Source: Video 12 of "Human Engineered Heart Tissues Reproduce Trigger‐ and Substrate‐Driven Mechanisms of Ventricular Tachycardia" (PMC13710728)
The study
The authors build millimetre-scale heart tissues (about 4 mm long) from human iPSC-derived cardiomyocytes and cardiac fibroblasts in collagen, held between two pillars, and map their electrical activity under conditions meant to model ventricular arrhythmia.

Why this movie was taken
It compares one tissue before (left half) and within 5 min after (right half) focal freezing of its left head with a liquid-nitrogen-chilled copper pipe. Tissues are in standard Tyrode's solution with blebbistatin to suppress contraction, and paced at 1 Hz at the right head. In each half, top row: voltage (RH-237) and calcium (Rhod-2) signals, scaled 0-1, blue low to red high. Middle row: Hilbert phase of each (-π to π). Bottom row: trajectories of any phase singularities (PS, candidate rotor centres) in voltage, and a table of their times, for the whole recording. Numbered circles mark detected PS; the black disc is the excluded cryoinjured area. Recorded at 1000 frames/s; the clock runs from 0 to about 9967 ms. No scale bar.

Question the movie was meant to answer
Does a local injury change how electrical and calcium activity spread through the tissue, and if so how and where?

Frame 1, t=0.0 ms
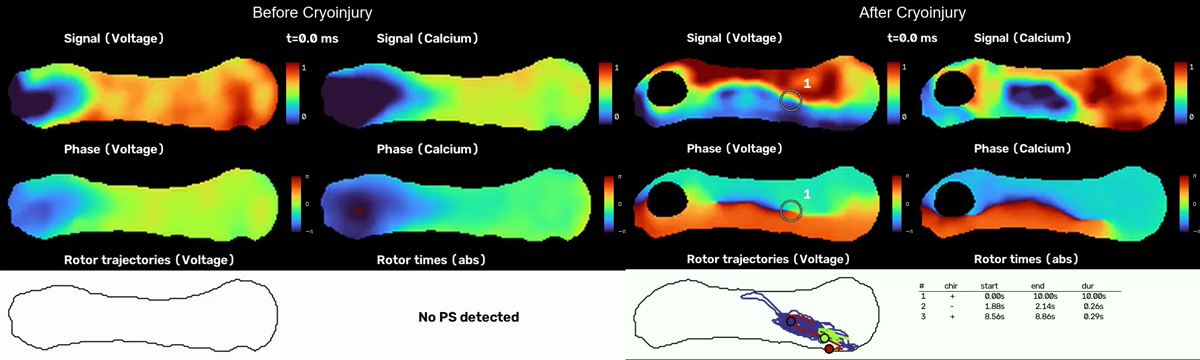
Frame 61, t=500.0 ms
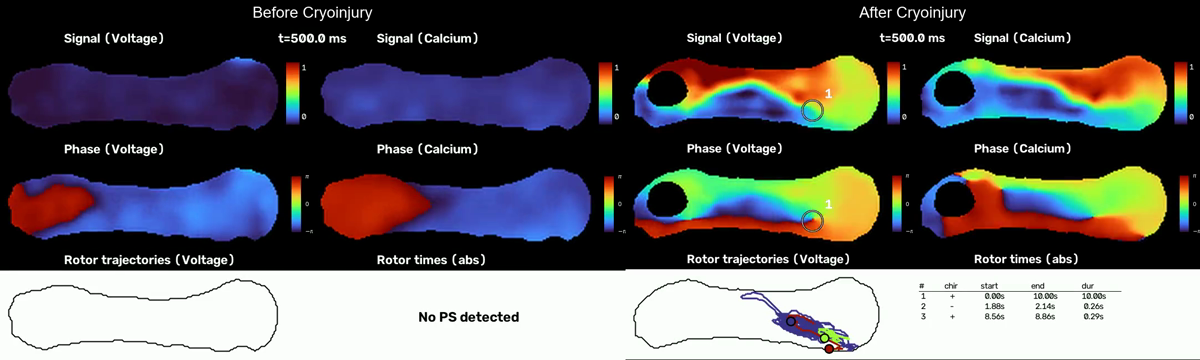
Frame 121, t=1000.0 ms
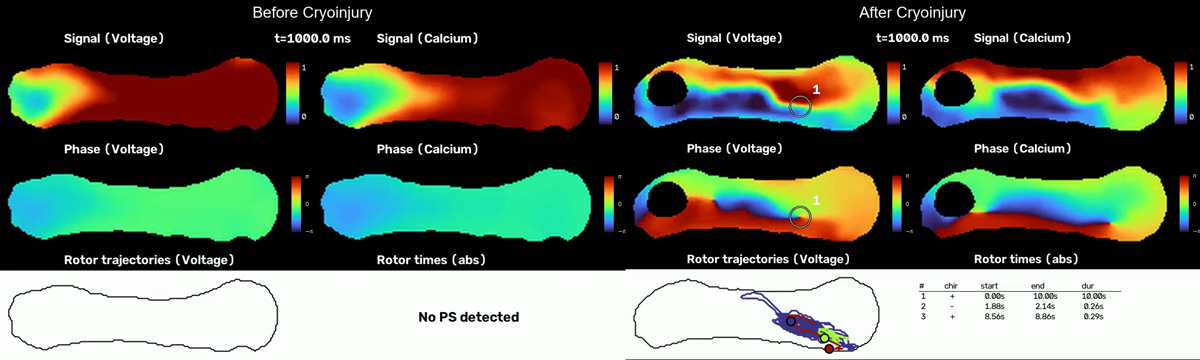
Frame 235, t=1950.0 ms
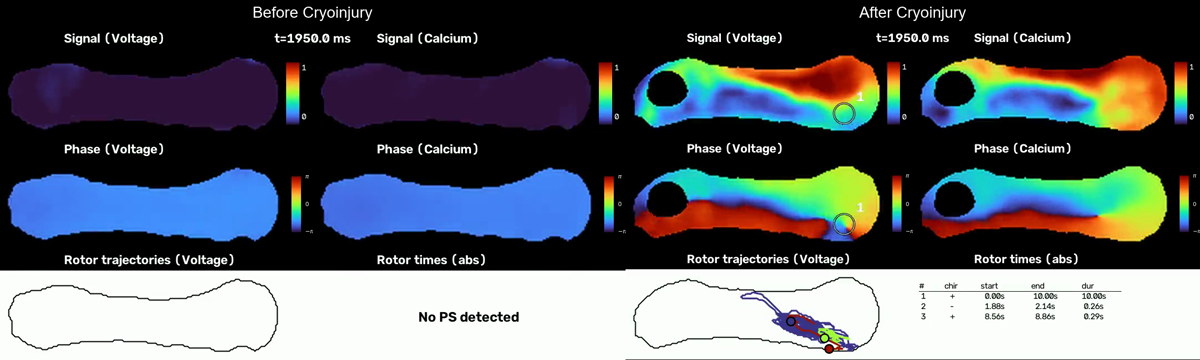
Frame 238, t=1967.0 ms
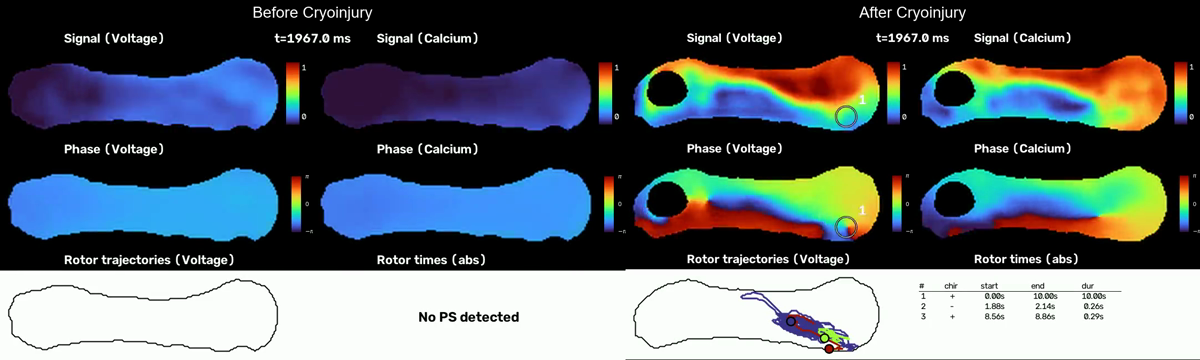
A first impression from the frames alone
The rotor core shuttles along a lengthwise line once per turn, so the tissue may behave as two edge cables joined at the heads. Singularity 1 moves in step with the rotation rather than wandering at random. It lies nearest mid-shaft while excitation crosses the shaft (567, 1133, 2567, 3650, 4650, 6650, 7650 and 8267 ms). It lies nearer the paced head while the wave returns along the opposite long side (283, 2267, 4300, 4833, 6833, 7300 and 9400 ms). The sharp phase boundary runs lengthwise from near the injury to this pivot on most turns. This looks like a linear functional core, with fast travel along the long sides and a slow or blocked zone between them, rather than a rotor anchored to the dead tissue. A fixed structural barrier, such as a fibroblast-rich or poorly aligned midline, is a guess. Refractory cells alone could also make such a line.

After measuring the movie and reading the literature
Injured heart strip's rotor circles a short line
In three of three tiny human heart strips filmed after one end was frozen, a circling electrical wave turned around a short lengthwise line where each spot tends to fire twice per turn, and in the strip examined most closely that line lay almost 2 mm from the injury.

What causes the line described here is untested, and simple uniform-tissue simulations did not reproduce it. What the movie shows is clearer.

After the left head was frozen, one wave circled for the whole 10 s. It ran leftward along the upper side, crossed, returned along the lower side and turned in the paced head. The first reader noticed that the rotor centre moved in step with this circuit. It does. Marked and re-detected positions agree to about one grid pixel. Over some twenty turns of about 506 ms the point moved along a narrow, slightly tilted track three times longer than wide; rotation phase explained about half of its lengthwise position, far above scrambled turns, in voltage and less strongly in calcium. The shuttle is present in 3 of 3 cryoinjury movies, all picked by the authors for long tracks.

A synthetic test shows that an ordinary detector on a fixed line of block produces such a shuttle, while a point core does not. Independently of the detector, the core peaks twice in 18 of 19 turns and activation jumps 177-265 ms between neighbouring rows. The wave therefore turns around a line about 0.7 mm long. Double peaks appear in 15 of 17 turns in Video 8b but only 16 of 25, or 9 of 25 at another core pixel, in 8a, so I do not claim a proven line core for all three.

Two parts of the reader's picture need correcting. The blocked line does not span the shaft: nearer the injury, midline tissue fires about 117 ms after the upper edge and roughly 140 ms before the lower, as if the wave leaks slowly across. And this crossing competes with the path round the frozen rim. Mixed signals from different depths remain possible.

Before injury there was no midline delay at that place, only a few milliseconds toward the other head. But the right half fired almost at once at 1 Hz, a weak test. I lean modestly toward functional or anisotropic block. Pacing contributes to timing early on, explaining PS position as well as rotation does before 6 s, but less well later.

The source paper plots the tracks and reads such rotors as anchored at the injury border; Figure 8 itself could not be opened. Here the pivot lies 1.9 mm from the lesion; in the other two tissues it lies 0.5 mm away, which anchoring could fit. Line cores, detector points moving on them and double-rate firing are already published. This is a human-tissue example of a known kind, with a caution about anchoring in 1 of 3 tissues.

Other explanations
1. Detector/Hilbert artefact with a compact core (5%). For: a squeezed point core gave R2 0.31. Against: its scatter was 0.5 px, about nine times too small; double peaks and jumps do not use PS.

2. Fixed structural midline barrier (20-25% as cause). For: before injury the midline lags the edges by about 4-11 ms toward the left head; Cx43 staining shows some disorganised regions. Against: that lag is in the other half, and the line's distance from the injury differs among the 3 tissues. Untested directly.

3. Anchoring at the frozen area, the paper's claim (10% here; quite possible in 8a and 8b, where the median distance is 0.5 mm). For: a second low-amplitude defect beside the disc with an opposite-sign PS in 175 of 600 frames; the wave does round the rim; nothing shows that re-entry would continue without the injury. Against: the long-lived PS is 1.9 mm away.

4. Pacing drives the shuttle (5%). For: before 6 s the 1 Hz clock explains PS position as well as rotation does (0.437 against 0.419), and after 6.5 s it still explains 0.48. Against: after 6.5 s rotation explains more, 0.69.

5. Overlapping signals from two depths (possible contributor, 15%). Single-view imaging cannot exclude it, for the double peaks or the mid-shaft 'crossing'.

Uniform-tissue simulations gave either SD under 0.5 px or no phase locking: against refractoriness alone, but weak because the model was generic.

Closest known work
Nearest, PMC13705599 (opened): simulation showing that a linear core may appear as a meandering rotor under ordinary PS detection. Same explanation of the shuttle; no engineered human tissue.

PMC8494009 (opened): linear-core rotors have a block line at the centre; in rabbit VT PSs sit on and jump along it. There PSs are short-lived; here one track cycles for 10 s.

PMC6004038 (opened): HL1-6 monolayer re-entry cores are lines of block, with a cell on the line firing at twice the rotation rate. Cell-scale, 2D, atrial cell line.

PMC13710728 (source, opened): same data, read as anchoring.

PMC4629901 (search result only): anisotropy block model, a lead.

What is left as new: the same kind of core in human engineered strips, and in 1 of 3 a pivot 1.9 mm from the lesion. No matching report in the searches made. Classic anisotropic re-entry is established knowledge; no paper on it was opened.

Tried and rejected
Automatic circle and label reading failed at first (static text picked up) and was redone. Repeated or spliced frames: none found; nearest distant-frame similarity 0.965. Pacing as sole driver: not favoured. Compact core: rejected by synthetic control. Whole-shaft blocked line: rejected; tissue at x=35-42 keeps full amplitude and little second harmonic, with 1.03 calcium but 1.34 voltage peaks per turn, so voltage there is not perfectly single. Pre-injury midline delay at the line: not found, though the same measure finds 4-11 ms delays toward the left head. Simulations: did not reproduce the line. Double peaks in all three tissues: not uniform, weak in Video 8a.

